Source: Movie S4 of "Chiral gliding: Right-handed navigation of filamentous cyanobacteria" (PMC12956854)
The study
The authors film filaments of the cyanobacterium Lyngbya lagerheimii, which are chains of single cells that glide along solid surfaces and can reverse direction, and test how the physical environment (fully surrounded by liquid, or on agar exposed to air) affects their gliding. They combine experiments with simulations and a physical model.

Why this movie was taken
In other experiments filaments glide out of a droplet onto agar by themselves. Here the surroundings change instead: filaments in liquid medium (BG-11) are pipetted as a microlitre droplet onto an agar substrate, and the liquid evaporates within a few minutes, leaving them on the agar in contact with air. Single greyscale panel, no fluorescent marker; droplet experiments were imaged by phase contrast on an inverted microscope. The thin dark lines are filaments; the large rounded outline is the droplet. No strain comparison or drug is involved. No clock or scale bar is visible in the frames supplied; frame interval and scale are not stated.

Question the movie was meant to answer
Do the shape and gliding paths of the filaments depend on whether they are in liquid or exposed to air, and if so, how?

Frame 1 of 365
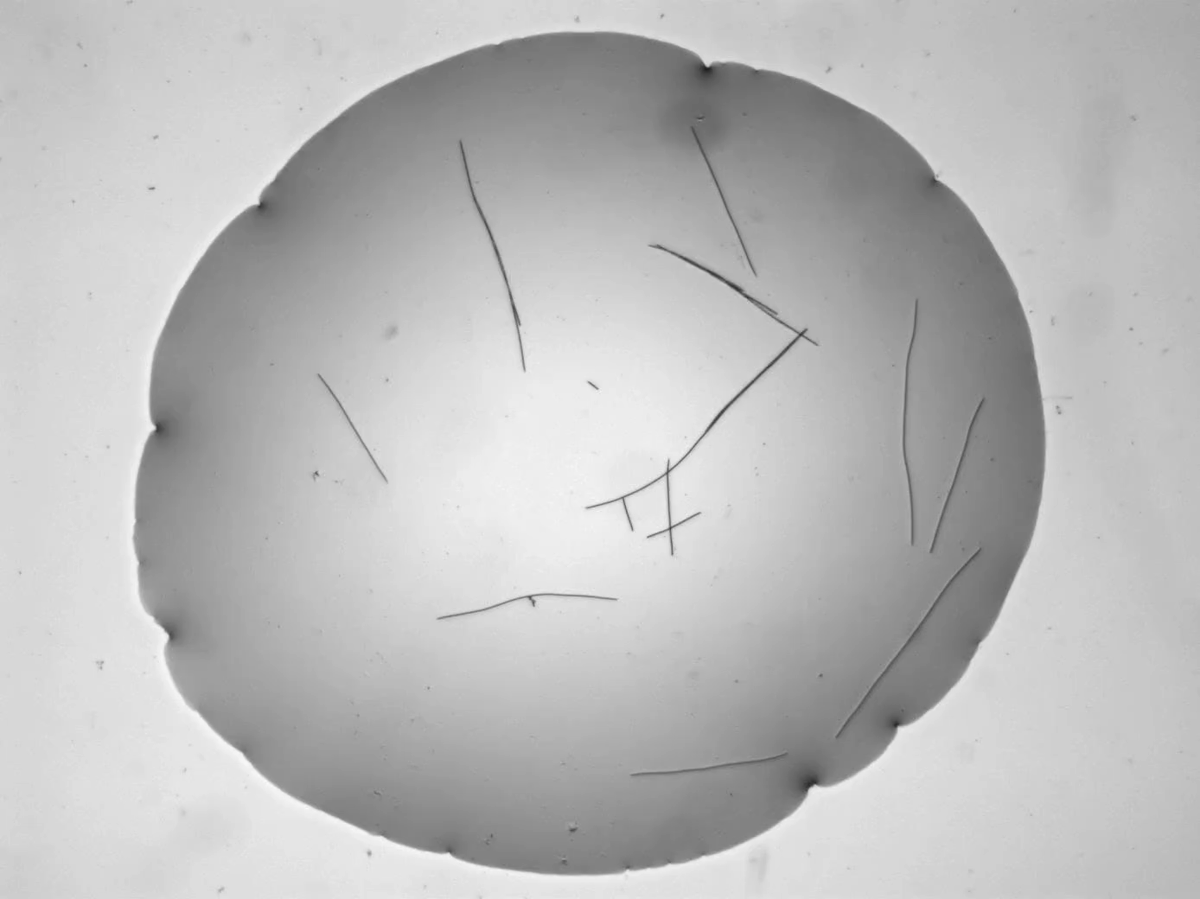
Each Lyngbya filament is a single row of cyanobacterial cells stacked end to end, usually inside a thin polysaccharide sheath, and it behaves as one flexible, self-propelled rod. In related filamentous cyanobacteria, the cells push along the filament's long axis while in contact with a surface, and in one species they also rotate about that axis as they advance, which makes the motion chiral (PMC12286601). The force generator is still debated: slime extrusion, type IV pili and surface fibrils have all been proposed, and force measurements in two relatives favour adhesion over slime extrusion (PMC11178357). Quick reversals need cells along the whole chain to agree on a direction, and the filament's bending stiffness resists curving of its path.

Here the filaments lie in a droplet that is about to evaporate. Losing the liquid should replace surrounding water with a thin film and a meniscus along each filament, so capillary forces could press it to the agar and resist sideways motion. The test is whether that alone changes shape and path.

At this moment the filaments are still immersed, well inside a continuous droplet edge that is pinned at a few notches. About a dozen, of very different lengths, are straight or gently bent, with no coils or tight loops, as expected if stiffness dominates. Several cross or lie alongside one another near the centre, so contacts may also steer them. One frame cannot show which are gliding.

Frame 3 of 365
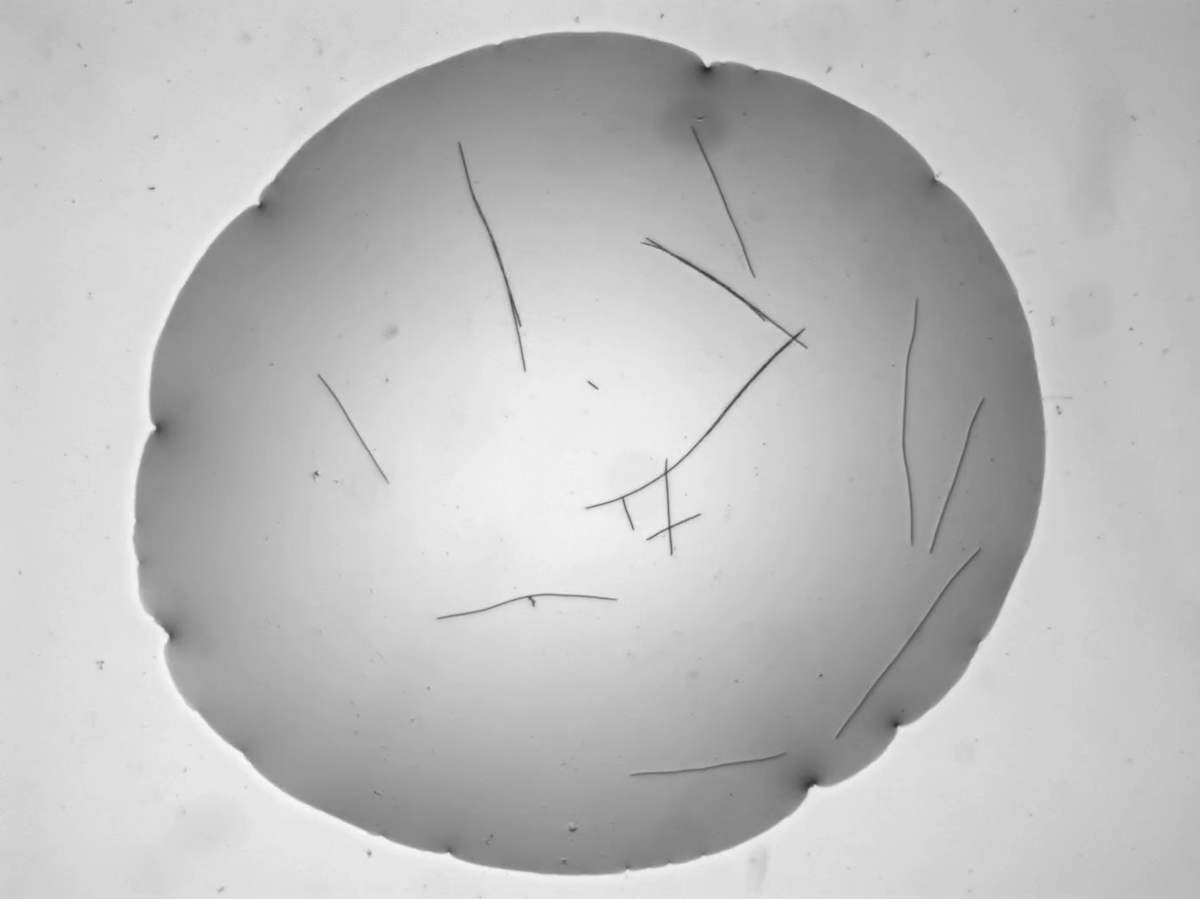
Two closely aligned filaments near the centre are moving together, while most others stay almost in place. The pair advances mainly along its long axis, away from its crossing with the long diagonal filament, as expected if cells along each chain push lengthwise. Its trailing ends also shift slightly sideways. The two trailing ends keep about the same spacing, while the leading tips, closed at first, splay into a small fork. So the filaments appear to travel as a loose bundle that can pivot, rather than as one rigid rod.

The diagonal filament bows slightly near the crossing, perhaps dragged by the moving pair. Evaporation currents seem a weaker explanation because neighbouring filaments and debris barely move, although local flow or adhesion differences remain possible.

The droplet edge holds its position, so this is still motion in liquid. The small sideways shift suggests that lateral restraint is weak here. The near-still filaments may be paused, poorly engaged with the agar, or simply slow.

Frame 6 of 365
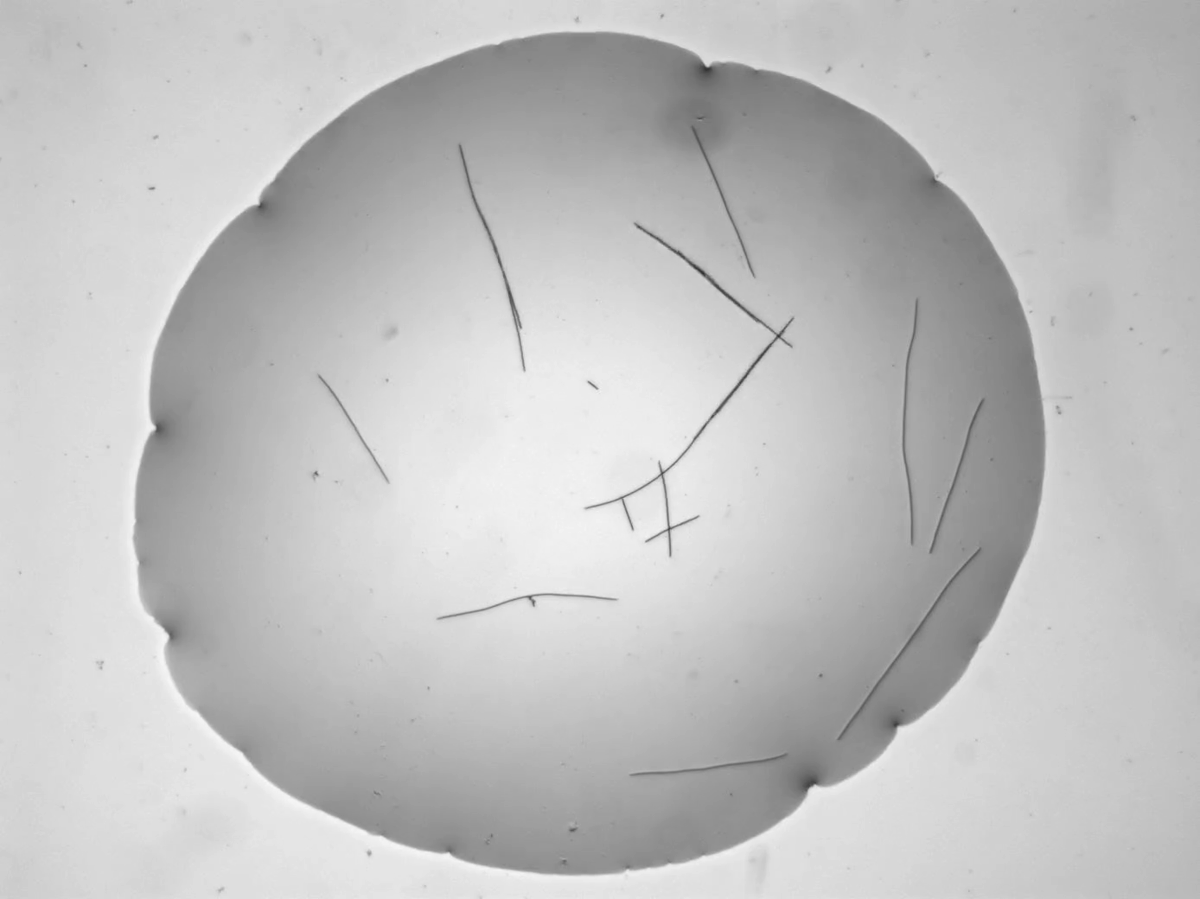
The moving pair is now passing its motion to filaments it touches. It still advances away from the crossing, but its front also swings sideways, so it pivots as well as glides. The long diagonal filament is carried along: its crossed end shifts mostly sideways while its far end stays put. A short filament touching the diagonal also turns, its contacting end moving most. Gliding cells push lengthwise, so this sideways displacement probably comes from drag at the contacts, through direct friction or sticky slime. It strengthens the dragging idea from the last note.

The pair's forked leading tips have come back together, so the splay was transient and the two filaments remain only loosely coupled.

Filaments outside this cluster barely move and the droplet edge is unchanged, which makes a droplet-wide current unlikely, though local flow could contribute. While submerged, then, filaments can apparently be pushed sideways and pivoted by their neighbours, as expected if little holds them to the agar.

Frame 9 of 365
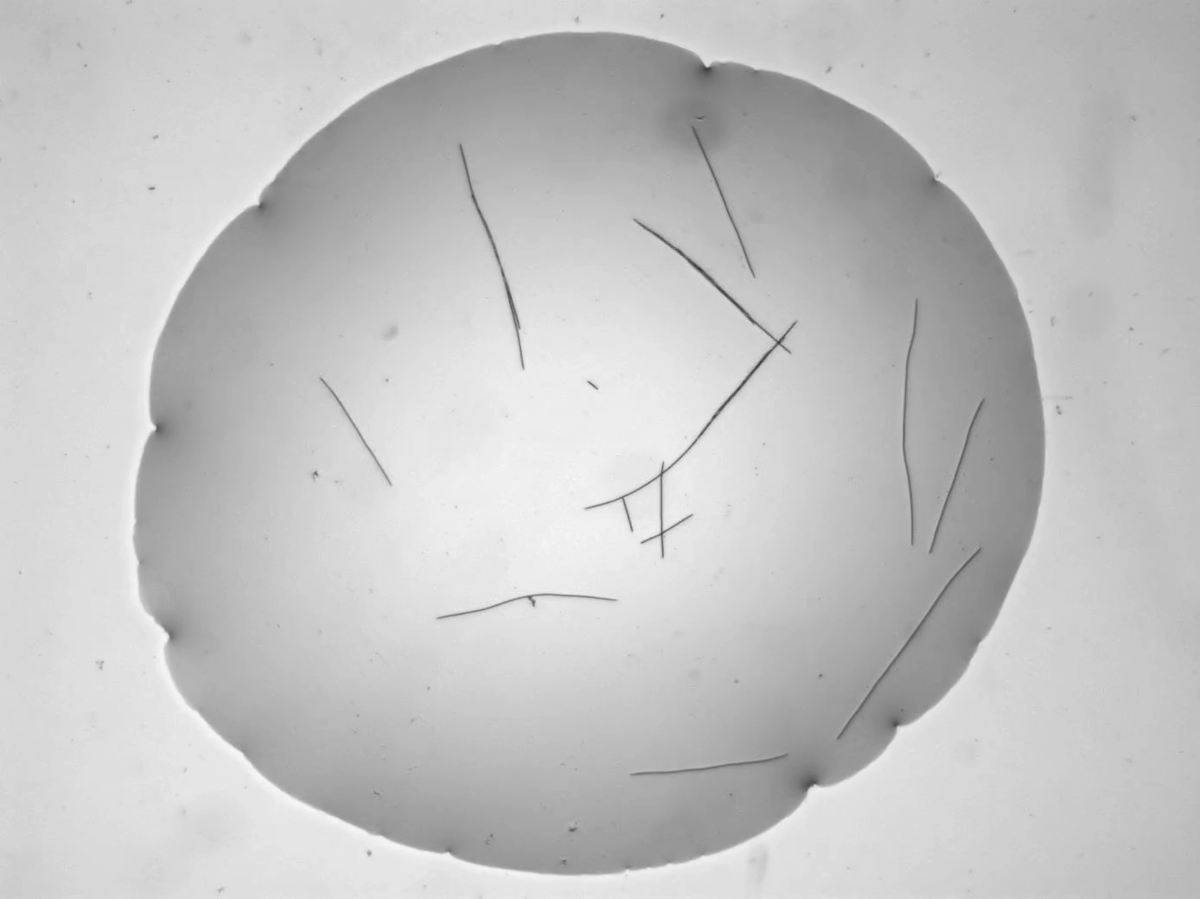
Contact forces are now rearranging a second set of filaments beneath the diagonal one. The short filament touching the diagonal keeps turning, but its touching end now stays almost fixed while its far end swings steadily sideways, together with the smaller filament crossing it. That smaller filament shifts largely along its own axis, so it may be gliding and dragging its neighbour, with the contact on the diagonal acting as a loose hinge. Pulling by the diagonal alone, suggested earlier for this turn, no longer suffices, although passive carriage of the small filament is also possible.

The paired filaments have nearly stopped advancing but still pivot, and their crossing with the diagonal slides sideways. Their leading tips part briefly and close again, so their coupling is still loose.

An isolated filament on the far side slips slightly along its length, the best sign yet of gliding without contact. Filaments near the unchanged droplet rim stay still, so weak lateral restraint in liquid remains the simplest reading.

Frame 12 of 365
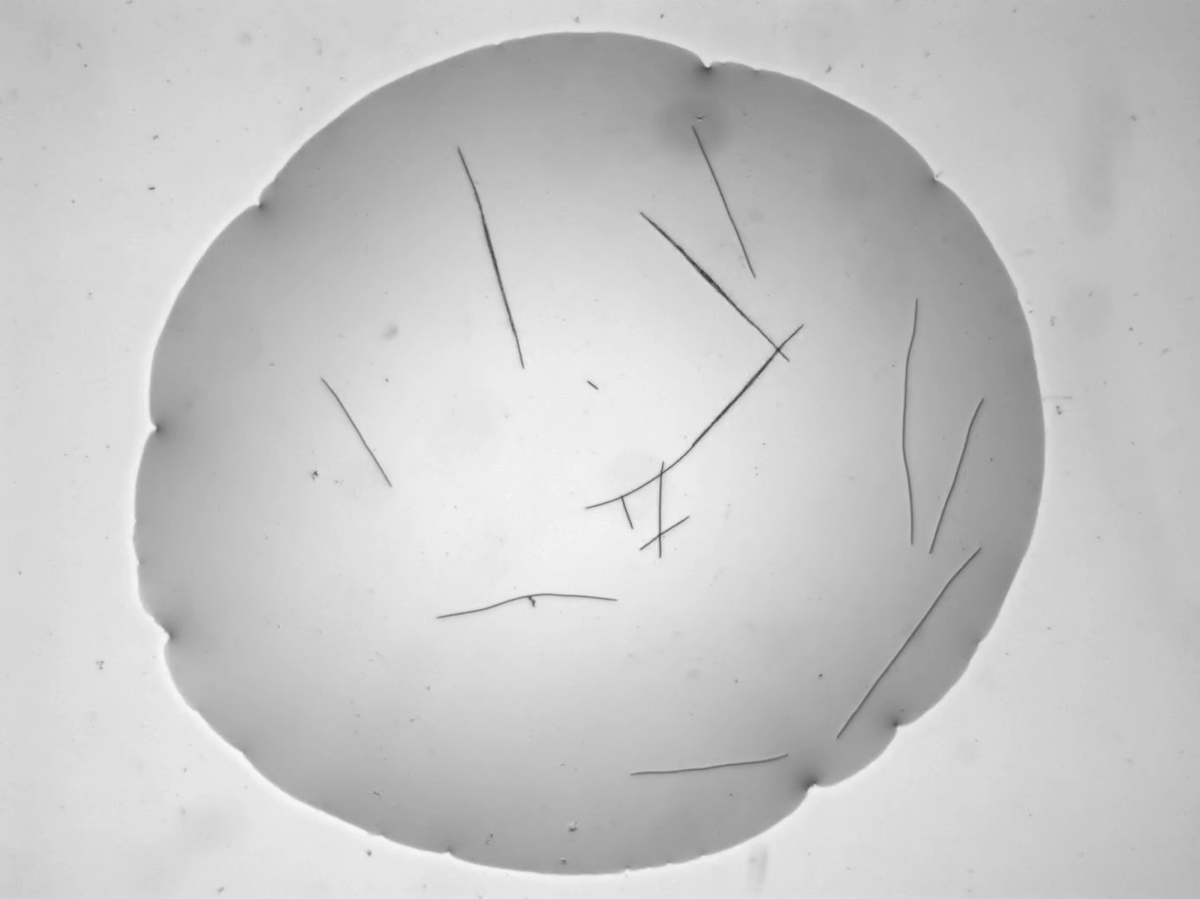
Contact between side-by-side filaments is now shaping this part of the liquid-phase motion. The long filament on the near-left side, until now read as one, is apparently two closely apposed filaments: a free tip and a small gap show near its inner end, then close, and a thickened stretch of contact reappears farther up. As they come together, the bundle's bow largely straightens while its inner end stays put. Bending stiffness could drive this, with slime or capillary-free adhesion holding the partners together and gliding shifting one along the other, though the frames do not show which partner moves.

The central pair behaves similarly. Its front swings sideways, bows and splays, then closes and springs partly back. That quick recoil is mostly sideways, so elastic recovery fits better than a gliding reversal. The other end keeps shifting at the crossing, and the diagonal is still carried along. Beneath it, the short filament and its small partner pivot a little further. The droplet edge holds, so none of this yet tests the effect of air.

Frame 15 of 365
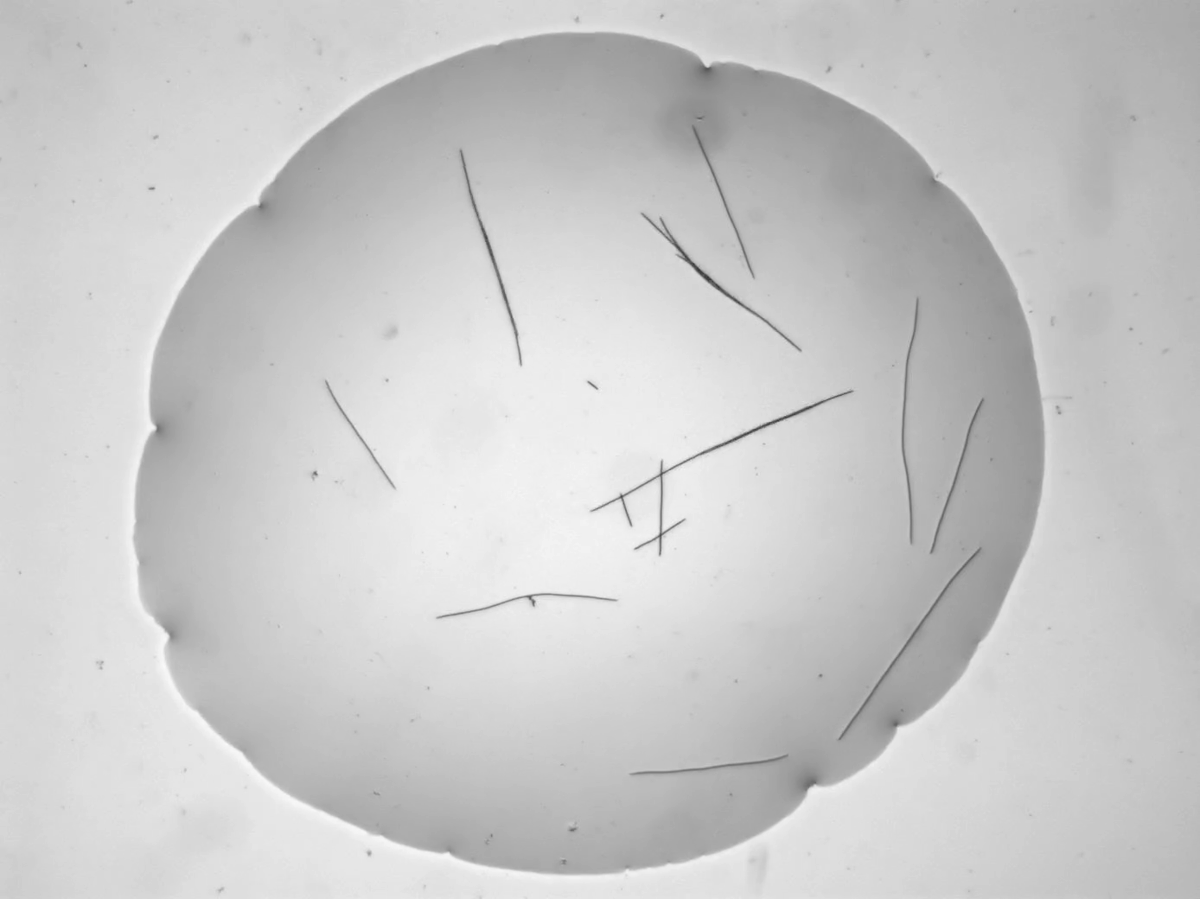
The long diagonal filament has broken free of the central pair, and its bend relaxes. Once the crossing opens, its outer end swings away from the pair, fast at first and then slowing. The inner end barely moves, and the bent filament becomes nearly straight with little change in length. That fits stored bending energy released against viscous drag better than lengthwise gliding, though gliding may have helped break the contact. It also supports the earlier idea that the pair was pulling the diagonal sideways. A thicker stretch along the diagonal hints that it, too, is a bundle.

The released pair bows, and its front splays again. An additional free end behind the two tips suggests that the "pair" may contain three filaments, slipping past one another.

The small filament beneath continues along its own axis, and the isolated far-side filament slips slightly. The droplet edge is unchanged, so this broad sideways sweep still occurs in liquid, where the agar evidently offers the diagonal little lateral hold.

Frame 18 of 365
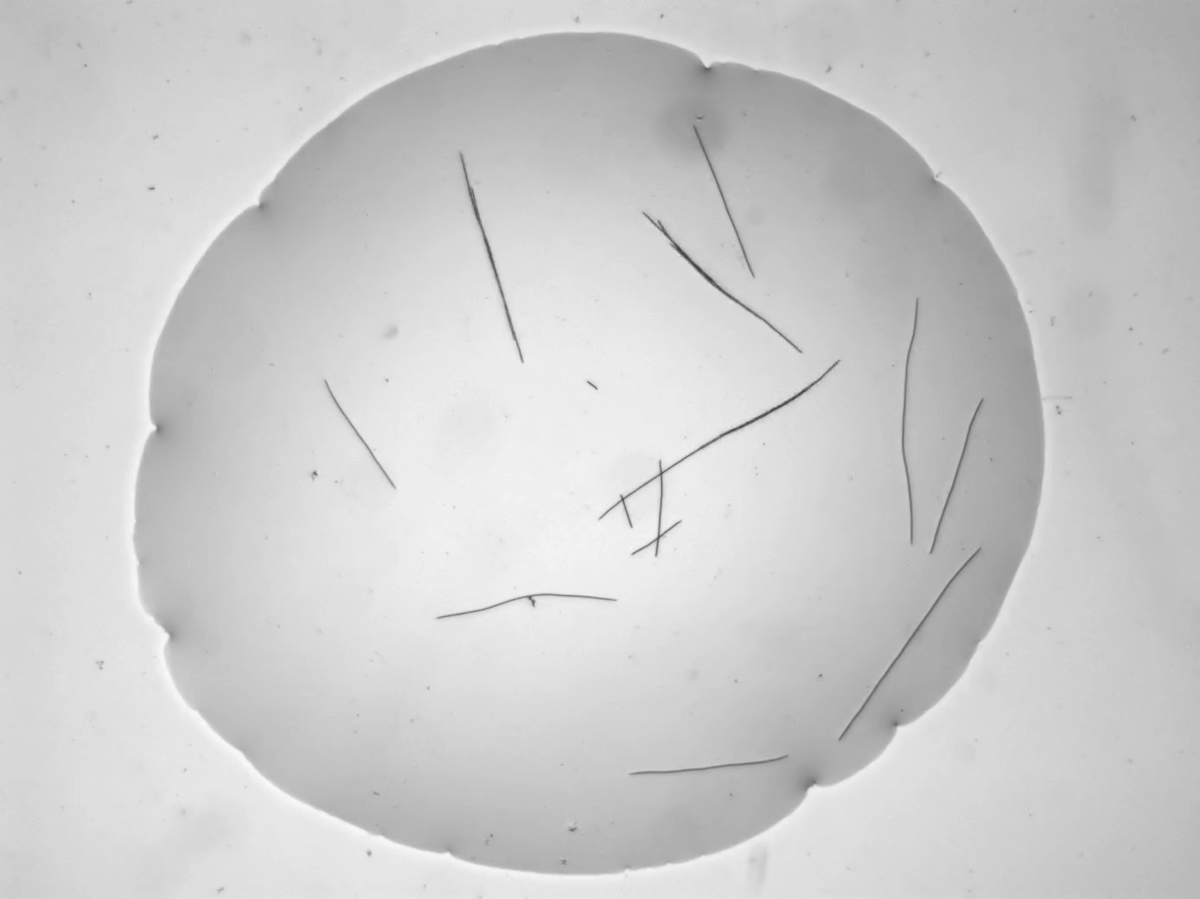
The long diagonal filament has bent again without touching the central pair, so the cause may lie within its own bundle. Its outer end stays put at first, then swings abruptly back toward the pair and holds a curve. The inner end shifts the opposite way, so the whole chain pivots about a point between them. Bending is strongest toward the outer end, beyond the thickened stretch where filaments probably overlap. If adhering partners push past one another, catch and slip, they would load and release bending stress in jumps. This qualifies my last note: the previous sweep need not have been only recoil from the pair, although a brief unresolved contact remains possible.

The central bundle also straightens, splays into three tips and partly closes again, supporting three loosely coupled filaments. The near-left bundle shortens slightly overall as its thick region changes, consistent with increasing overlap by sliding. The rim-side filaments and droplet edge remain unchanged, so these rapid bends still occur in liquid.

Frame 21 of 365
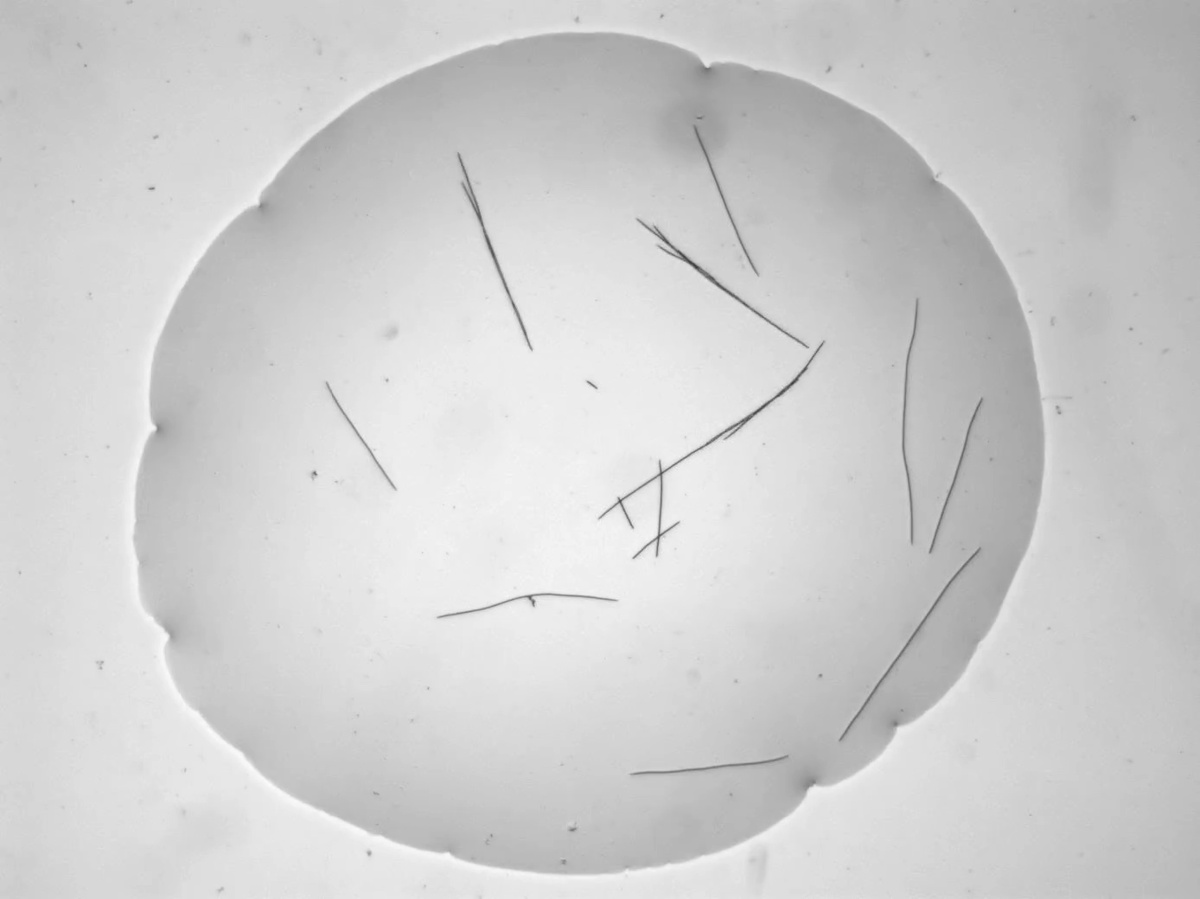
The diagonal bundle is now separating at an internal filament end, so at least two partners are carrying its bend. Its outer part first straightens, then curves sharply back toward the central bundle while its inner end stays nearly still. As the curve tightens, a free tip peels away partway along, on the convex side. Partners sliding against each other while stuck together would create shear and bend the bundle; once the stored bending force exceeds the adhesion, a stiff tip springs out. Rolling is another possibility: filaments of a related species rotate about their long axis as they glide (PMC12286601), and a bent bundle that rolled would swing its curve from side to side. Which partner is gliding cannot be told.

The near-left bundle follows a similar sequence: its inner end swings abruptly sideways, then a second tip opens near its outer end. It is slightly shorter end to end, fitting further sliding into overlap. The central bundle straightens, pivots and splays again into three tips. Single filaments near the pinned rim hardly move, so in liquid the largest deformations remain concentrated in bundles, and the effect of air is still untested.

